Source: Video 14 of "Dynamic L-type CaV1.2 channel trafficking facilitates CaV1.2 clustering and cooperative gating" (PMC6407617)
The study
The authors use live-cell microscopy and electrophysiology to ask how the L-type calcium channel CaV1.2 moves inside cells and near the plasma membrane, whether microtubules and actin filaments matter, and how this relates to channel grouping and activity. The cells are tsA-201 (human embryonic kidney derived), transfected with CaV1.2 fused to tagRFP plus the accessory subunits α2δ and β3.

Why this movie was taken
It is one of several close-up examples of how CaV1.2-containing structures behave at or near the membrane in vehicle-treated cells (no cytoskeletal drug). It is a small cropped TIRF microscopy view, so only fluorescence within roughly 100 nm of the coverslip is well excited. Red is CaV1.2-RFP. A cyan arrow drawn by the authors points to a structure; its caption does not explain the arrow. Scale bar 2 µm. The methods give 5 frames per second for this type of recording; no clock is printed.

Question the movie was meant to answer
What do CaV1.2-containing structures near the plasma membrane do over time, in position, shape, brightness and number?

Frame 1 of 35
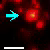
These kidney-derived cells are building and trafficking a foreign calcium channel. CaV1.2, the pore-forming subunit, carries the tagRFP, while unlabelled β3 and α2δ should raise the amount that reaches and stays at the plasma membrane. In tsA-201 cells, other β subunits seem to differ in this mainly by protecting the channel from degradation, and about 70% of surface CaV1.2 was estimated to come from recycling (PMC9082888). In atrial-derived cells, CaV1.2 lies along microtubules and cortical actin, and is endocytosed and recycled through Rab11a compartments (PMC6135870). Because TIRF excites only the layer next to the coverslip, the RFP signal reports channels in the membrane or in carriers just beneath it, and it cannot by itself tell these apart.

At the start, CaV1.2 is concentrated in discrete structures of very unequal content rather than spread evenly. The structure the arrow points to holds the most channel: it is about 1.2 µm across with an intense centre, far larger than a single transport vesicle, so it is probably a large cluster, an endosome-like compartment or several carriers too close to resolve. A smaller structure, roughly 0.7 µm, lies almost against it, and fainter puncta surround them. On the side without puncta there is only a dim, diffuse patch, perhaps deeper channel. With no cytoskeletal drug, the transport machinery should be intact. The recording can now test whether the large structure stays in place, moves, splits, merges or fades.

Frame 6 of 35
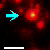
The large CaV1.2 structure holds its position over this second while its core gains signal. Its outline shrinks only slightly, but the centre brightens stepwise over about 0.8 s and then dips a little. A small punctum nearby, dim enough for its changes to show, does not brighten in parallel, so a general focus or illumination change is unlikely; the smaller neighbour is also steady, but its centre sits near the top of the display range. Either more channels are gathering in the core, or the compartment is moving a few tens of nanometres closer to the membrane, where TIRF excites it more strongly. The slight tightening of the outline would fit compaction, but that is a guess.

At the edge of the large structure, a small punctum that was separate is now joined to it by a bridge of CaV1.2 signal. This could be a carrier docking or a tubule, but the two may simply lie too close to resolve, and fusion is not shown. Another punctum farther out along that side shifts by about 0.2 µm in the first 0.6 s and then loses most of its signal, so some small carriers are more mobile than the large structures, which probably are tethered.

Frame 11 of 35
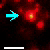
The large CaV1.2 structure is reshaping and shifting slightly, and its core moves away from the arm. The core travels about 0.2 µm directly away from the place where the arm joins, most of it in the last 0.8 s. The body's nearer side edge draws in by about 0.2 µm, and its opposite edge advances by about 0.1 µm. The smaller neighbour stays put, and the core's distance from it hardly changes, which rules out stage drift. Such a short step could be a loosely tethered compartment jostled or tugged by the cytoskeleton, or channel redistributing inside it; it is not a long run along a microtubule.

The bridge persists and now stands out as a thin, beaded arm with two puncta. A tubule under tension would look like this, as on endosomes in other cells, but so would separate carriers lined up closely. The core remains intense without a spreading halo of channel, so there is no sign of the structure fusing and emptying into the membrane, and nothing has clearly detached.

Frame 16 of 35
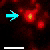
The large CaV1.2 structure keeps creeping away from the arm, and its opposite corner approaches a small stationary punctum. The core and body each move about another 0.1 to 0.2 µm in roughly the direction they were already taking, while the smaller neighbour and the punctum hold position within about 0.1 µm. Repeated small steps in one direction are harder to explain by random jostling alone, and a weak, steady pull is possible. The core stays compact, with no lasting change of shape; its outline flickers between frames, as noise or small tilts in the evanescent field would make it do.

Between the advancing corner and the stationary punctum, a weak bridge of CaV1.2 signal brightens. It stays dimmer than either structure, so this may be close approach rather than contact.

The arm also changes. Early in this second its inner bead settles against the body's corner, leaving a dimmer, bent strand leading outward. Either a flexible tubule is being partly drawn in, or the body and a nearby carrier have moved closer; merging is not resolved. My earlier idea of a tubule under tension is weakened by the bend. The large structure shows neither splitting nor a spreading loss of channel.

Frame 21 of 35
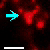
The large CaV1.2 structure is losing its concentrated core and stretching into a wedge. The core dims from the start of this second, stays compact for about 0.4 s, then lengthens and fades until little stands out from the body. Meanwhile the core moves another 0.2 µm away from the arm before it is lost, and the body's far end extends by about 0.2 µm and tapers. The small stationary punctum keeps its signal, so bleaching or focus drift is unlikely to explain this.

The body's bright area shrinks by about a tenth rather than growing as the core dims, and the arm's outer part dims too. Simple spreading of channel along the compartment is therefore not shown; some channel has probably lifted or tilted out of the evanescent field, perhaps under a pull at the narrowing end. The brightest levels are compressed in the display, so part could still have spread unseen. No halo of channel spreads around it, so fusion with the plasma membrane is not supported.

The arm's inner bead stands out again, nearly stationary while the body draws away, which weakens my earlier idea that it was being drawn in. It is probably a separately held carrier or a tubule swelling; the faint link remains, and no piece has clearly split off.

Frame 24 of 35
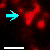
The large CaV1.2 structure and its arm are becoming one elongated, nearly continuous structure, about 2.3 µm from end to end. Within the first 0.2 s the arm's two beads join into a short rod. Over the next 0.4 s the body's near corner reaches into the gap, so the faint link becomes a solid strand, and the arm's outer tip lengthens by about 0.2 µm. The arm's signal roughly doubles while the body's falls by only a few percent. The body's opposite corner draws in by about 0.1 to 0.2 µm, weakening its bridge to the stationary punctum, and its tapered end extends slightly the other way.

This stretching along one slanted axis fits a membrane compartment drawn into a tubule, with channel-bearing membrane moving into the arm. In other cells, motors on microtubules pull such tubules from endosomes (PMC8047104), but no microtubule is labelled here. The arm could also have tilted closer to the coverslip, which would brighten it without transfer, or separate carriers could have closed up.

My last note leaned towards a separately held carrier; the coordinated reshaping now favours a connected tubule, though true continuity is below resolution. The smaller neighbour shifts by less than 0.1 µm, and nothing has detached.

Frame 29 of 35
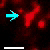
The large CaV1.2 structure holds its stretched form for this second and remodels only locally, so the joined shape was not a momentary overlap. The bright part of its tapered end thins near its base from roughly 0.5 to 0.4 µm, mostly in the first half second, and its tip lengthens by 0.1 to 0.2 µm, turning the wedge into a body with a stem. Channel-bearing membrane is probably being drawn out at this end, although part of the stem's edge could simply be lifting out of the evanescent field, since dim signal still flanks it.

The link to the arm narrows briefly and recovers, so no scission is seen. The arm's outer end dims or draws back slightly at the end of this second, so the whole structure is not clearly lengthening in both directions. This persistence supports a connected tubule, but closely apposed carriers remain possible.

The smaller neighbour and the punctum on the opposite side stay put. A faint punctum beyond the neighbour leaves its site and slides about 0.3 to 0.4 µm farther from the large structure, the clearest sideways movement of a small carrier in this second and too short to show how it is driven.

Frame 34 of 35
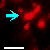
The large CaV1.2 structure appears to divide, releasing the stem as a separate, channel-rich piece about 0.4 by 0.6 µm. The neck thins and dims over roughly the first 0.6 s while the tip stays bright. By 0.8 s the neck has dropped to about half its earlier brightness, with a weak link still present. By 1.0 s a clear gap of about 0.4 µm separates the two, as the piece moves another 0.1 µm or so outward. The parent's edge becomes smooth where the stem had been but does not draw back afterwards, so there is no measurable recoil to report how much tension the neck carried.

This sequence of stretching, necking and separation supports my earlier guess that channel-bearing membrane was being drawn out at this end. In other cells, motor pulling, branched actin and dynamin cut such tubules from endosomes (PMC8047104), often where an ER tubule crosses (PMC5412567); none is labelled here. A thin neck could still persist, too dim to detect or lifted out of the evanescent field.

The arm stays joined, so separation is local. The smaller neighbour and the stationary punctum keep their places and stay visible with little change, arguing against general fading or defocus.

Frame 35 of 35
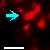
The piece released from the large CaV1.2 structure stays separate and rounds up over this last 0.2 s, as a pulled membrane fragment would once its tether is gone. Its trailing end, facing the parent, draws in by about 0.2 µm while its leading edge stays put, leaving a compact spot about 0.4 µm across. The gap therefore widens to roughly 0.5 µm through retraction rather than a run outward. Only dim signal remains at the trailing end, perhaps the remnant of the neck.

The parent keeps its rounded edge and its joined arm, with no channel refilling the gap, which strengthens the case for division. Two frames of clear separation cannot exclude a thin tether, or a neck lifted out of the evanescent field. Neither piece spreads a halo of channel, so there is still no sign of delivery into the plasma membrane. Over the recording, this CaV1.2 compartment remodelled near one site and probably divided; the piece's fate is not shown.

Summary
In other cells, membrane carriers bring channels to and from the plasma membrane, and pulling on compartments can draw out and cut tubules (PMC8047104). Here, CaV1.2 is unevenly distributed among structures near the coverslip. The largest, about 1.2 µm across, is probably an endosome-like compartment or a group of close carriers.

From 0 to 3 s it stays near one site while its core brightens, then creeps away from a beaded arm that appears to join its edge. By 4 s the core has been lost, probably in part by rising out of the evanescent field, and the body is a wedge. By 4.6 s body and arm look continuous, about 2.3 µm long. By 5.6 s the opposite end has narrowed to a stem. Its neck then thins, and a gap opens at about 6.4–6.6 s. At 6.8 s the piece has rounded up while the arm remains joined. The main structure probably divided after being stretched; the motors and fission proteins that might do this are not labelled.

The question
The movie answers partly. Position: the large structure makes no long run, but its core creeps about 0.5 µm away from the arm between about 1 and 4 s; the smaller neighbour and a nearby punctum stay within about 0.1–0.2 µm of their sites, while a fainter punctum slides 0.3–0.4 µm. Shape: the large structure goes from compact (frames 1 to 16) to wedge (21), to body with arm and stem (29), to body plus separate piece (35). Brightness: its core rises early, then is lost by frame 21, while a dimmer nearby punctum is steady; the arm then roughly doubles in signal (21–24). The brightest levels are compressed in the display, so channel amounts cannot be balanced exactly. Number: one structure apparently becomes two (frames 29–35), after an apparent joining with the arm (frames 21–24).

True fusion and fission are below resolution, membrane insertion cannot be distinguished, and one unperturbed example cannot show cytoskeletal dependence.

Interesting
The core is lost before the stem thins and separates, and the body's bright area does not grow as it goes. Channels may leave the evanescent field as the compartment tilts, or spread and then be sorted into arm and stem. Confidence is moderate for the order, low for the cause. Two-colour TIRF and widefield imaging, with a membrane or endosome marker, would separate redistribution from depth.

The stem separates while the arm stays joined. Fission may be controlled locally, perhaps by dynamin, actin or an ER contact at one neck; in MRC5 cells most endosomal tubules in areas of resolvable ER broke where ER crossed them (PMC5412567). Confidence is moderate for separation, low for mechanism. Label dynamin, actin, ER and Rab proteins, inhibit fission, and use super-resolution or correlative electron microscopy to look for a residual tether.

Faint, diffuse CaV1.2 signal lies on the side into which the stem grows, and it is there from the first frame, before any stem. It is therefore not simply drawn out with the stem; deeper carriers, ER or a shared cytoskeletal track are possible, as is coincidence. Confidence is low. Image microtubules and ER alongside the channel, follow released pieces for longer, and compare with nocodazole-treated cells.

